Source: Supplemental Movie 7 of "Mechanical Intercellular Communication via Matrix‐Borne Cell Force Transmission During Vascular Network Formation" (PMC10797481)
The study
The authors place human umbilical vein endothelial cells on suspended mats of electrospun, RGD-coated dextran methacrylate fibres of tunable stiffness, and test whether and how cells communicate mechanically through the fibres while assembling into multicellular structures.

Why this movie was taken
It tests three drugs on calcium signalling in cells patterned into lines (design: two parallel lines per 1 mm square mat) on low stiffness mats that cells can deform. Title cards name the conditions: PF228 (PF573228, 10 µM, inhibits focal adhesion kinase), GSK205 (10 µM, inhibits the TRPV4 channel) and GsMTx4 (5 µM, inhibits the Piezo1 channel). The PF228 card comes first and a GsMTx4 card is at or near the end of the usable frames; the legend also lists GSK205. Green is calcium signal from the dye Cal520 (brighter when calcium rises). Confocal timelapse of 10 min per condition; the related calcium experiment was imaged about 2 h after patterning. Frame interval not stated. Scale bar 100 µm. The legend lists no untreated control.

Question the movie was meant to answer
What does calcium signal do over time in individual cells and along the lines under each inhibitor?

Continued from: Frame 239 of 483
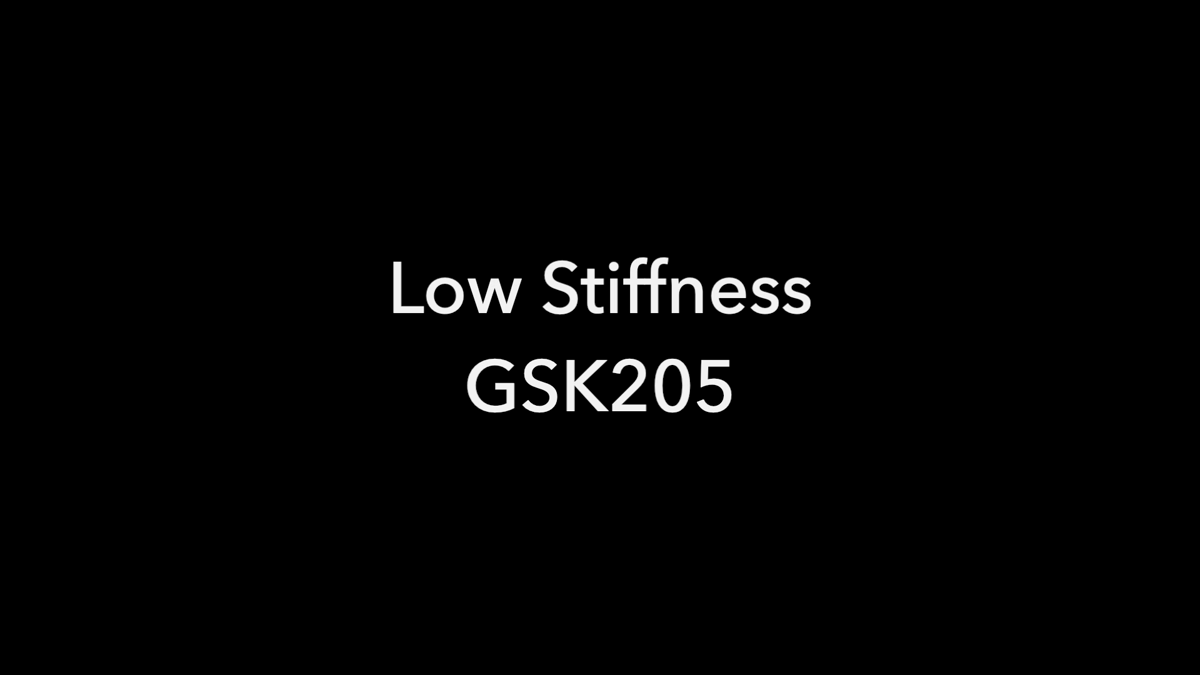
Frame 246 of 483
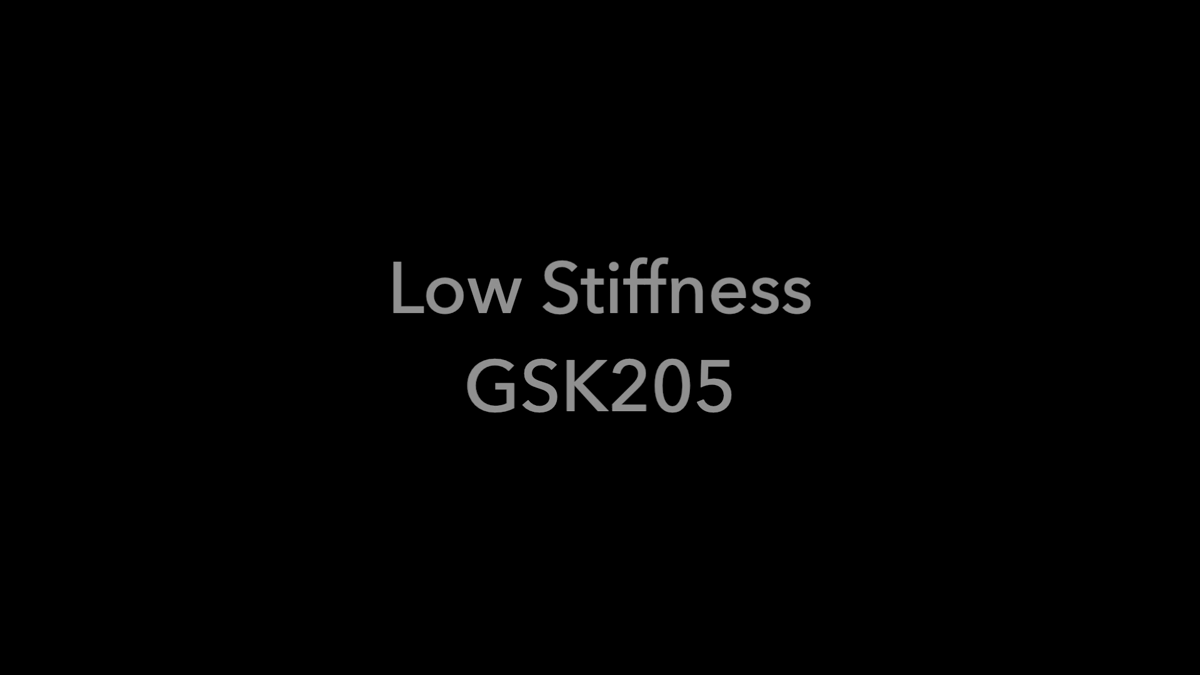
The GSK205-treated endothelial cells are still out of view, so whether calcium can rise with TRPV4 blocked remains unknown. The title card dims steadily, which confirms the fade-out suspected earlier; no Cal520 signal shows behind it, and no experimental time passes for the cells.

When the cells appear, their resting brightness should not be compared directly with that of the PF228 cells. TRPV4 can carry some calcium into unstimulated endothelial cells, so blocking it might lower the resting level slightly, but differences in dye loading, cell thickness or display settings could easily hide or mimic such a shift. Each cell's change from its own starting level is the fairer comparison.

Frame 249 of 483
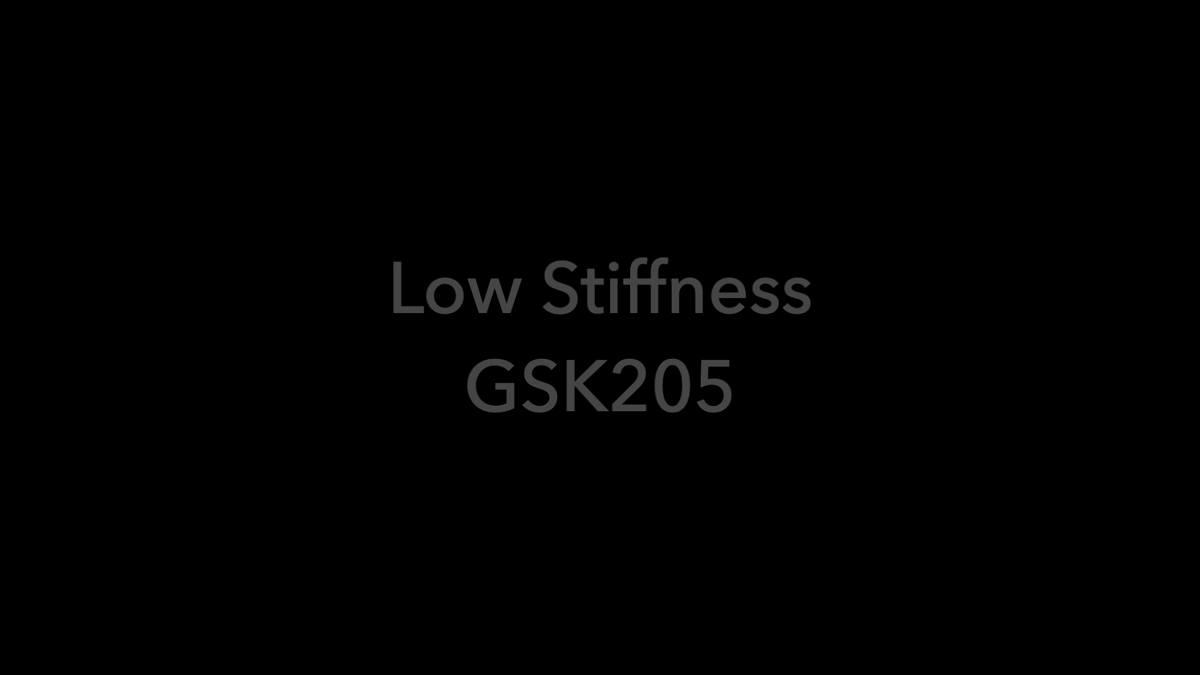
The GSK205-treated endothelial cells have still not come into view, so nothing can be said about their calcium with TRPV4 blocked. Only the title card fades further, with no Cal520 signal behind it, so this darkness does not mean that the cells are quiet, and no experimental time passes for them.

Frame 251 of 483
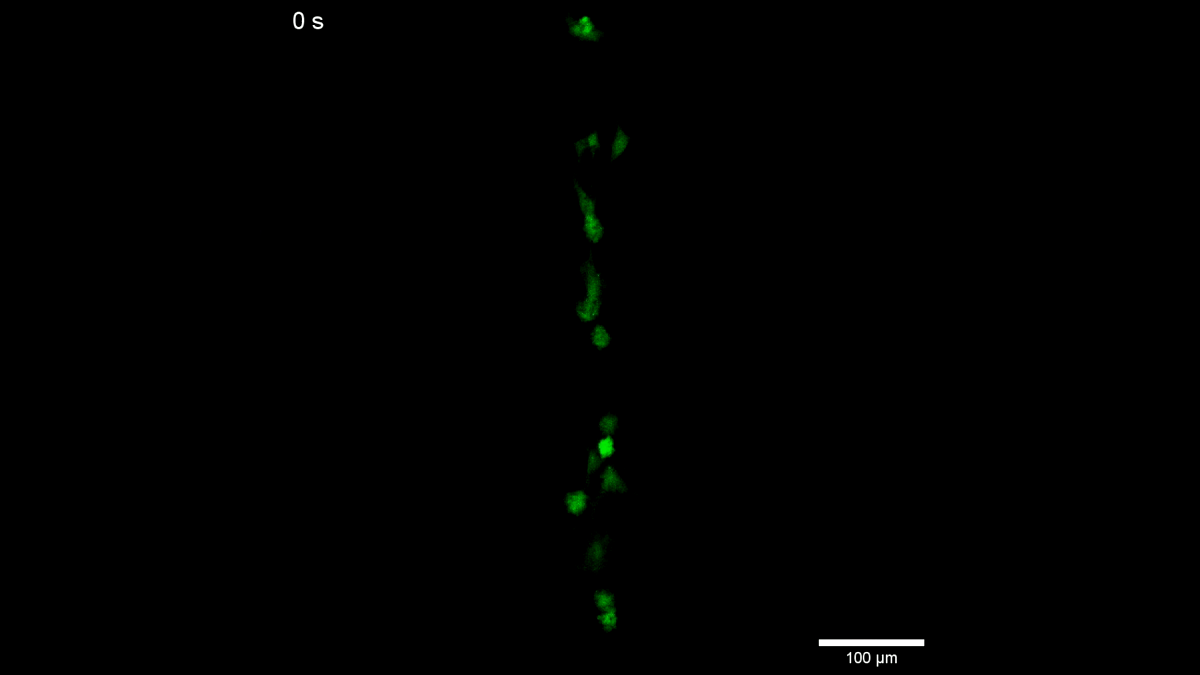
With TRPV4 blocked, the endothelial cells are now in view at the clock's 0 s, attached along one line as a mix of compact, rounded cells and elongated or angular ones with tapered ends. Polarised spreading is therefore present under GSK205, as it was under PF228. Several cells sit within about 15 µm of a neighbour or appear to touch it, while gaps of roughly 60 and 80 µm divide the line.

Cal520 signal varies more between cells than at the start of the PF228 run. One compact cell, about 15 by 20 µm, is far brighter than the dim neighbours beside it. Other rounded cells are dimmer, so thickness alone probably does not explain it; it could be in mid-transient, hold a sustained calcium load through stress or injury, or simply contain more dye. A fall from this level would support a transient, whereas a further rise may be hidden because its signal looks near the display's ceiling. Its neighbours' low signal shows no shared calcium rise at this moment.

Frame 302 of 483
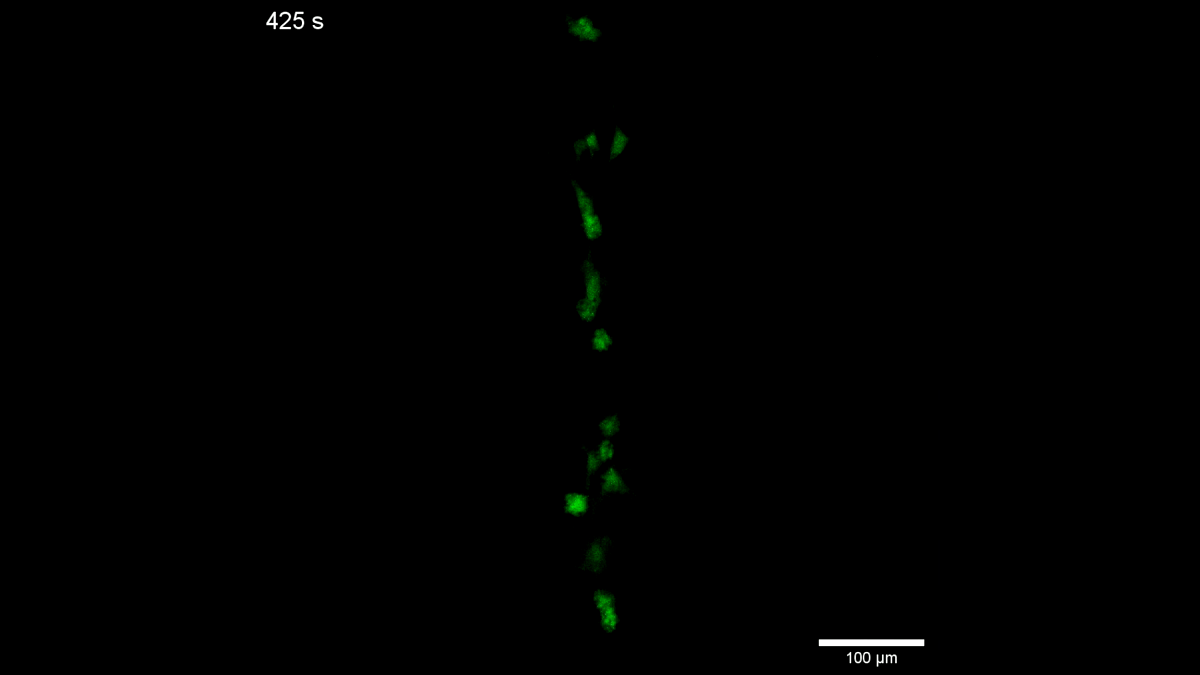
With TRPV4 blocked, single endothelial cells still raise cytosolic calcium and clear it again. The compact cell that was brightest at 0 s loses most of its signal by 40 s and stays near its neighbours' level from about 60 s, which fits the end of a transient. In the group at the far end of the line, a small bright cell brightens further, peaks near 40 s and settles by about 90 s. The elongated cell swells slightly near 75 s, then fires a full event: it leaves baseline near 290 s, reaches almost four times that level in its body by 335 s, and is nearly back by 400 s with little change in shape. The source is probably store release or another channel such as Piezo1, or TRPV4 that escaped block.

None of these events visibly spreads, even at about 8 s between frames. The lobe at one end of the elongated cell stays almost level while the body fires, so it is probably a separate cell in contact, and the rounded cell beside it does not respond.

Another rounded cell steps up by about a third between 205 and 270 s, eases slightly and stays bright through 425 s. Its outline does not shrink, so compaction does not explain it and a sustained calcium rise is more likely. No cell retracts as one did under PF228.

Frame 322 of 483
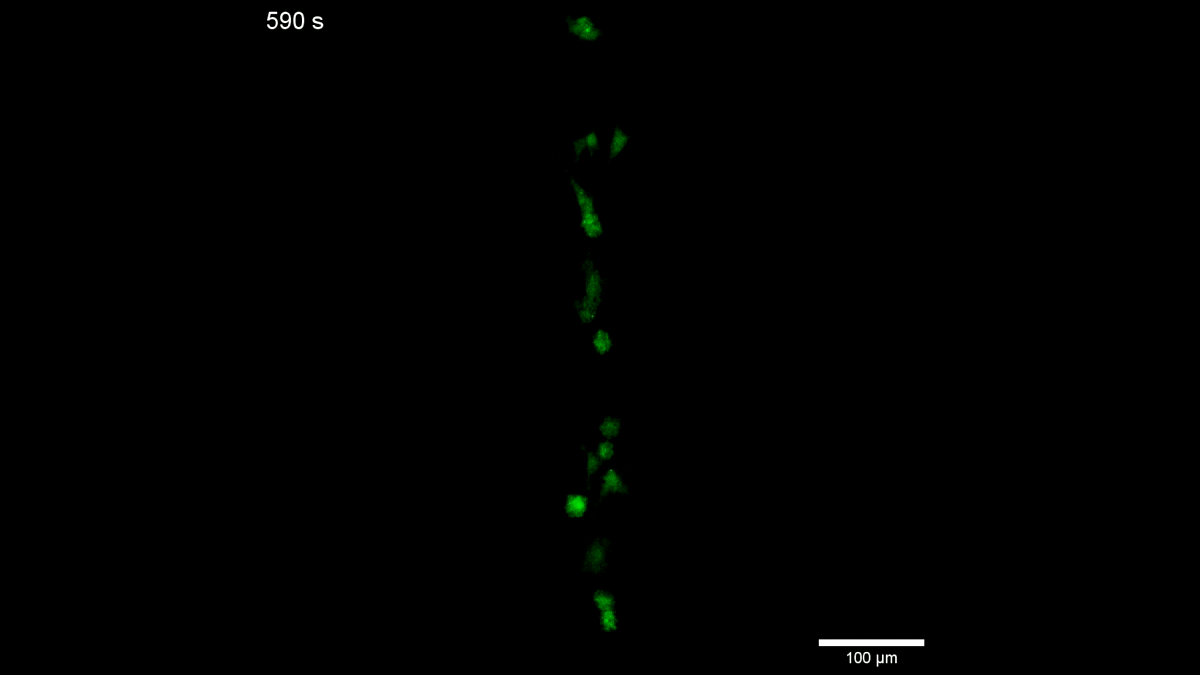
With TRPV4 blocked, the endothelial cells are quiet through the last part of the run. From 425 to 590 s no cell shows a clear rise and recovery in Cal520, and nothing passes along the line, although frames about 8 s apart would have shown another event like the elongated cell's. That cell stays low and ends slightly dimmer than before, so its large calcium rise looks like an isolated discharge rather than part of a regular oscillation.

The bright rounded cell holds its raised signal for the whole interval, at a steady width of about 22 µm and a steady area. Because it reached this level without shrinking, sustained calcium entry or slowed clearance fits better than a thicker body, although a change in height cannot be seen directly. Its closest neighbours do not brighten with it.

The cell body at the end of the line keeps two lobes joined by a waist that wavers around 10 to 12 µm, as its edges ruffle or bleb. The waist does not tighten progressively, so this looks like two touching cells, or one cell reshaping, and not a dividing cell pinching in.

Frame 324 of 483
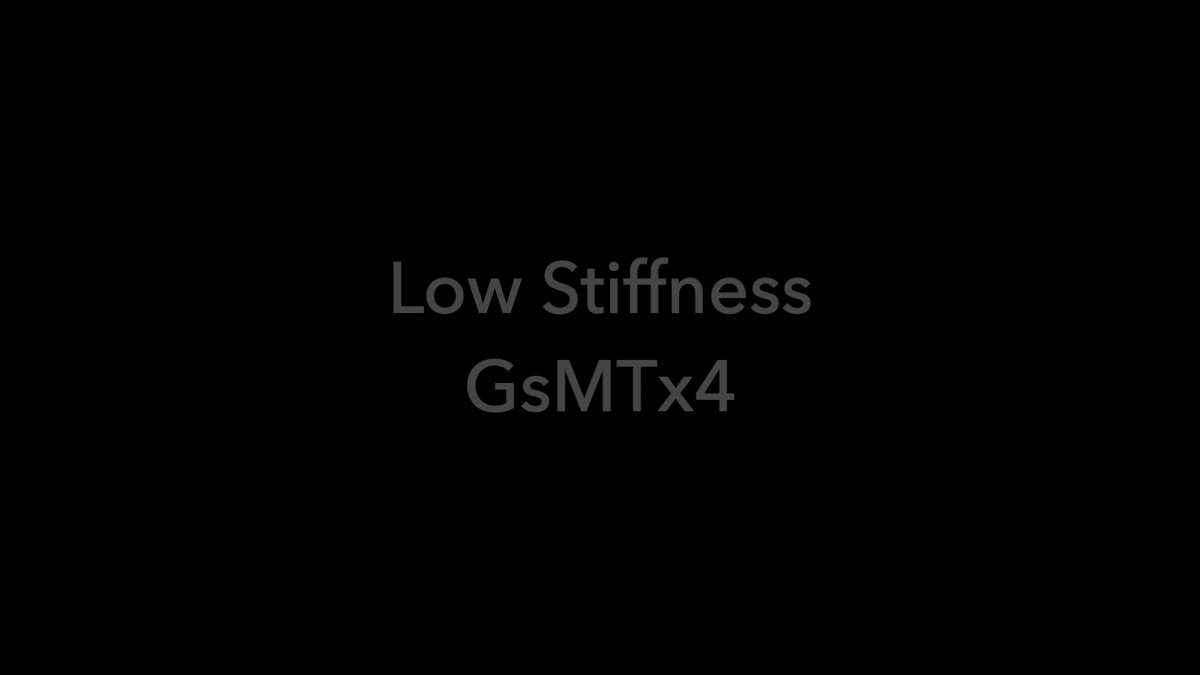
The GsMTx4-treated endothelial cells are not yet in view, so their calcium with Piezo1 inhibited is still unknown. The GSK205 run has ended and only the new title card is showing, with no experimental time passing for these cells.

GsMTx4 is a spider-venom peptide that, in other work, acts through the membrane and makes stretch-gated cation channels harder to open, rather than plugging the pore. At 5 µM, the concentration used here, its mirror-image form fully blocked the shear response of Piezo1 made in excess by cultured kidney cells (PMC6155315). It is not strictly specific to Piezo1, but it should leave TRPV4's chemical activation, FAK and store release less directly affected.

The GSK205 run makes this test more pointed, because three cells there raised or cleared calcium and a fourth stepped up and stayed high with TRPV4 blocked. If Piezo1 supplied those rises, similar ones should become rare here. If they persist, store release or another channel becomes more likely. With so few events in one line, though, a quiet run here could also be chance.

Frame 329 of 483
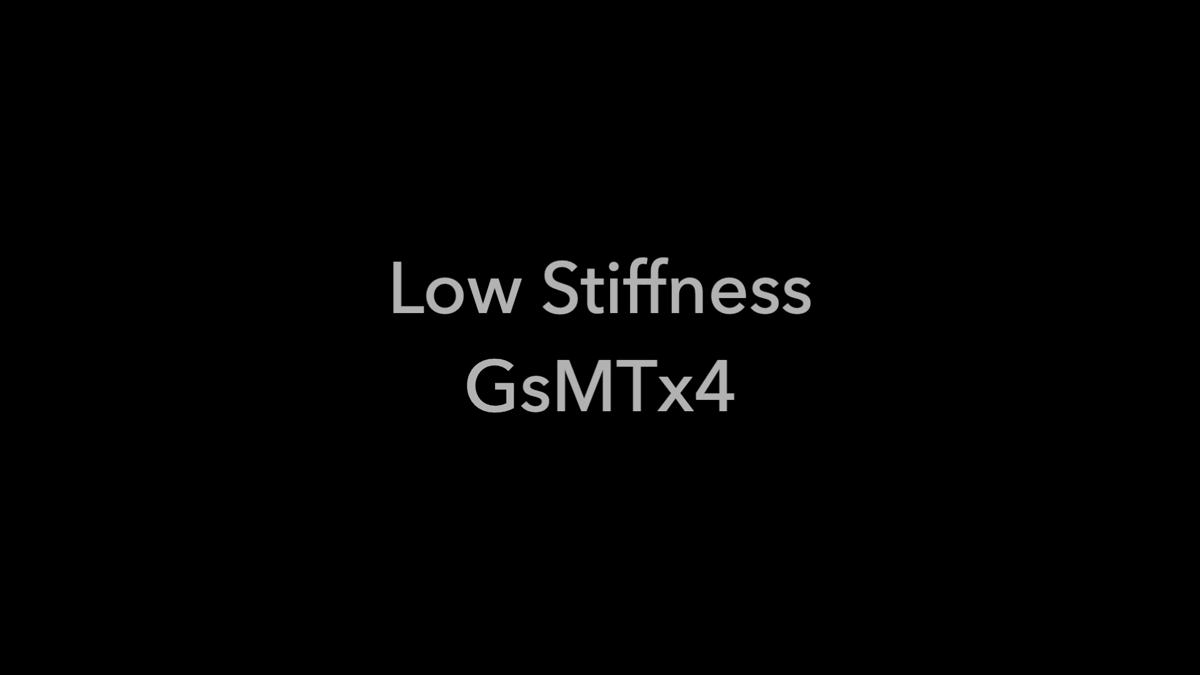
The GsMTx4-treated endothelial cells are still out of view, so their calcium with Piezo1 inhibited remains unknown. Only the title card brightens, with no Cal520 signal behind it and no experimental time passing.

When the cells appear, the type of calcium signal will limit what can be concluded. In other cell types, a cell's own actomyosin pulling opens Piezo1 near adhesions as small, brief, local flickers that were recorded at high speed close to the membrane (PMC6685976). Frames about 8 s apart would probably miss these, so a steady Cal520 level would not prove that Piezo1 is silent. What the movie can show is the larger whole-cell rise that follows if entry is amplified by store release. Such rises under GsMTx4, in cells that keep their shape, would suggest that Piezo1 is not essential for them, provided the peptide is blocking fully.

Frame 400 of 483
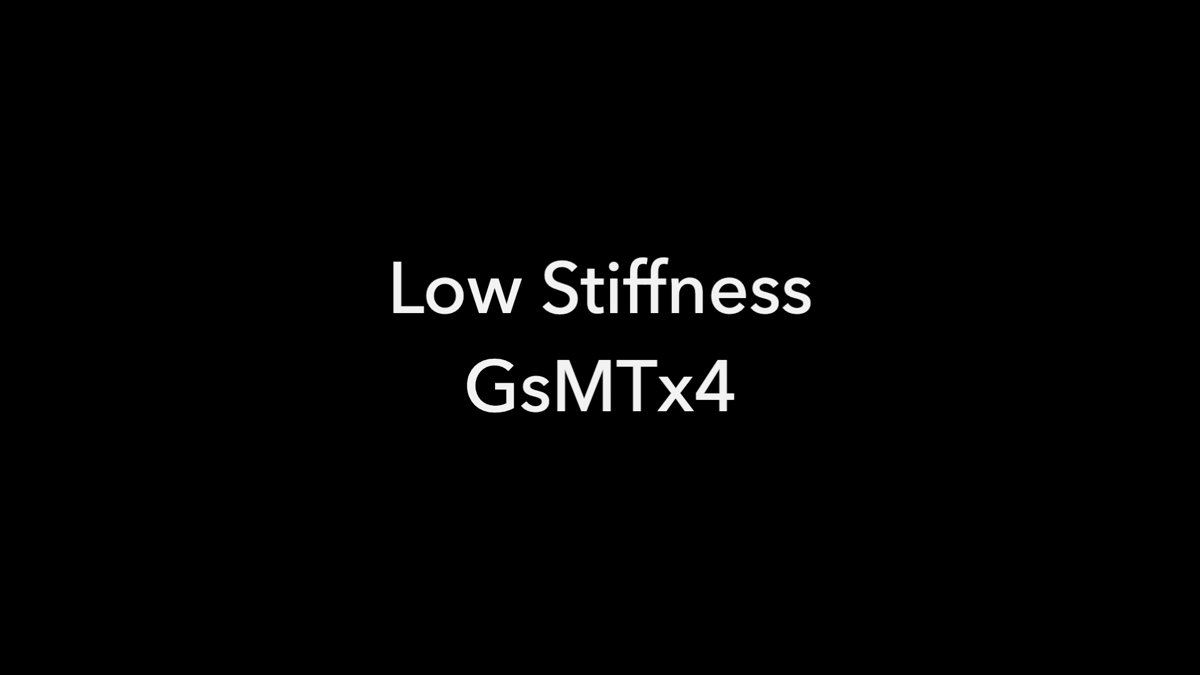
The GsMTx4-treated endothelial cells are still out of view, so their calcium with Piezo1 inhibited remains unknown. The title card reaches full brightness and has just begun to dim, probably the start of its fade-out, and no experimental time passes for the cells.

Piezo1 and TRPV4 may not be independent routes. In umbilical vein endothelial cells under shear stress, Piezo1 opening activates phospholipase A2, which leads to TRPV4 opening and a prolonged calcium rise (PMC7948745), although in portal vein the two channels appeared to act separately (PMC10946873). The elongated cell's rise of under two minutes under GSK205 would fit a Piezo1 trigger without that prolongation, but the rounded cell that stayed high for minutes would not, and store release could explain either. If the Piezo1-first order holds here, GsMTx4 should remove the trigger as well as the later TRPV4 phase, leaving mainly rises started by store release or by other activators of TRPV4.

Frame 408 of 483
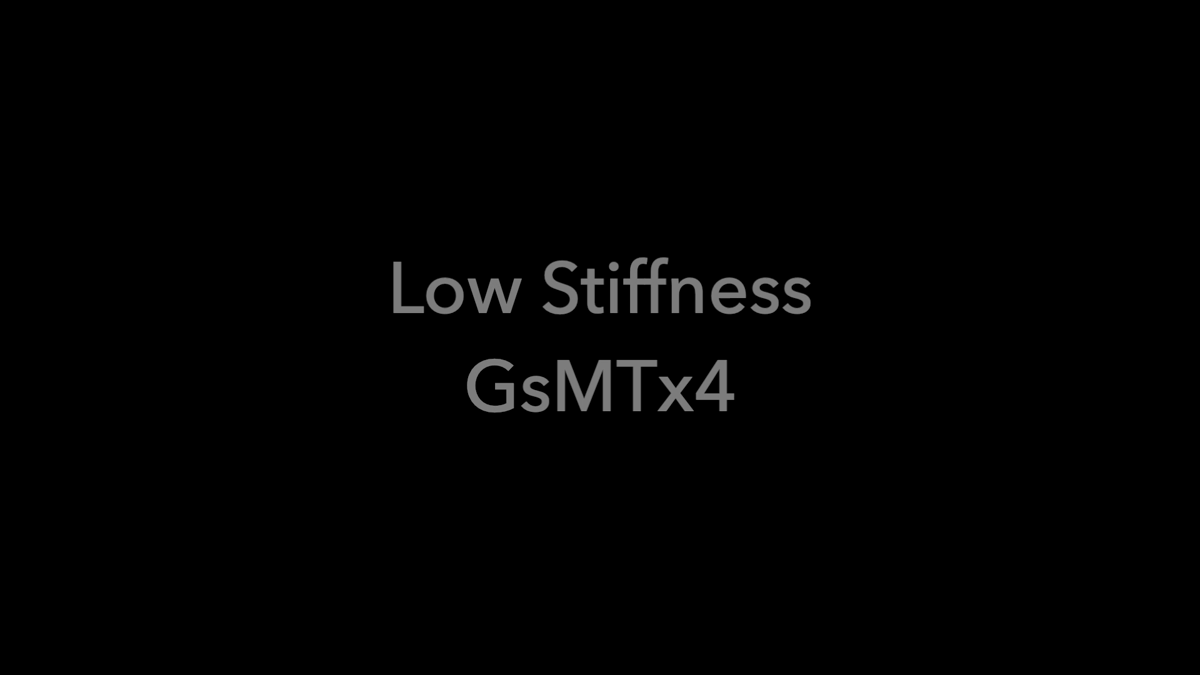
The GsMTx4-treated endothelial cells are still out of view, so whether they raise calcium with Piezo1 inhibited remains unknown. The title card dims steadily, which confirms the fade-out suspected earlier; no Cal520 signal shows behind it, and no experimental time passes for the cells.

When the cells appear, their shape will help in reading their calcium. GsMTx4 acts at the membrane, so integrin grip and actomyosin pulling should be less directly affected than under PF228. If the cells stay spread and tapered but hold steady Cal520, that would fit tension being produced without being turned into large calcium rises, though the GSK205 line also stayed quiet for more than 160 s at its end. Cells that round up or retract would be harder to interpret, because calcium entry through Piezo1 can itself feed back on contractility and adhesion turnover in other cells.

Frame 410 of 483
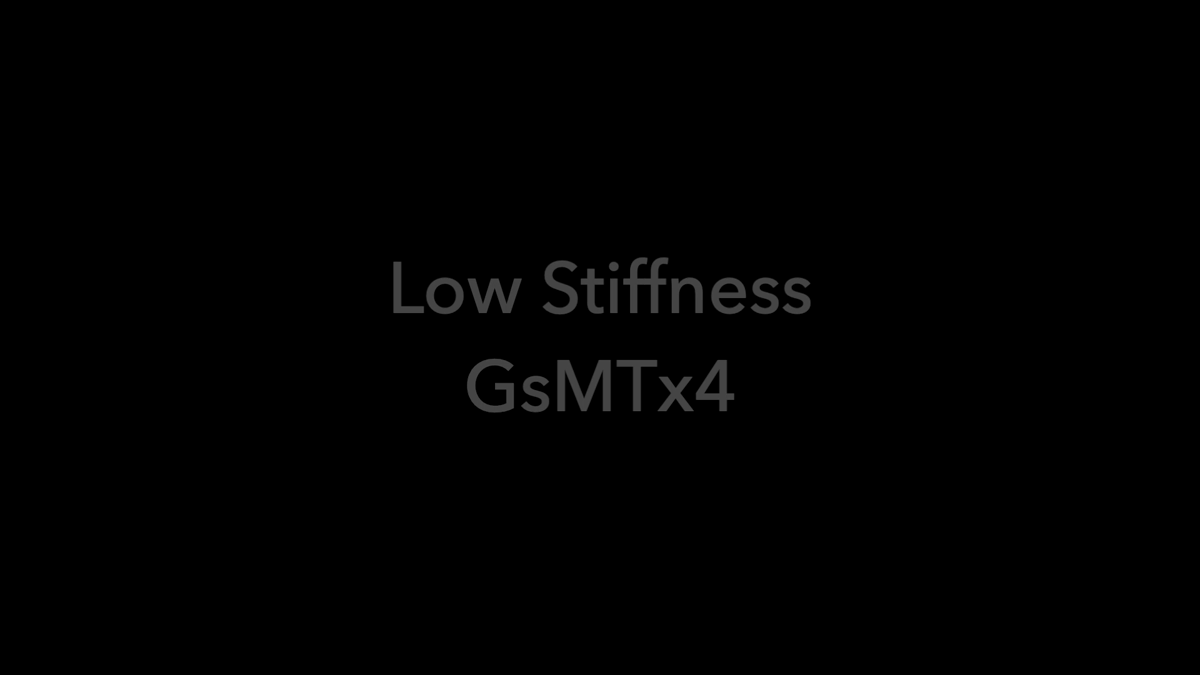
The GsMTx4-treated endothelial cells have still not come into view, so nothing can be said about their calcium with Piezo1 inhibited. Only the title card fades further, with no Cal520 signal behind it, so this darkness does not mean that the cells are quiet, and no experimental time passes for them.

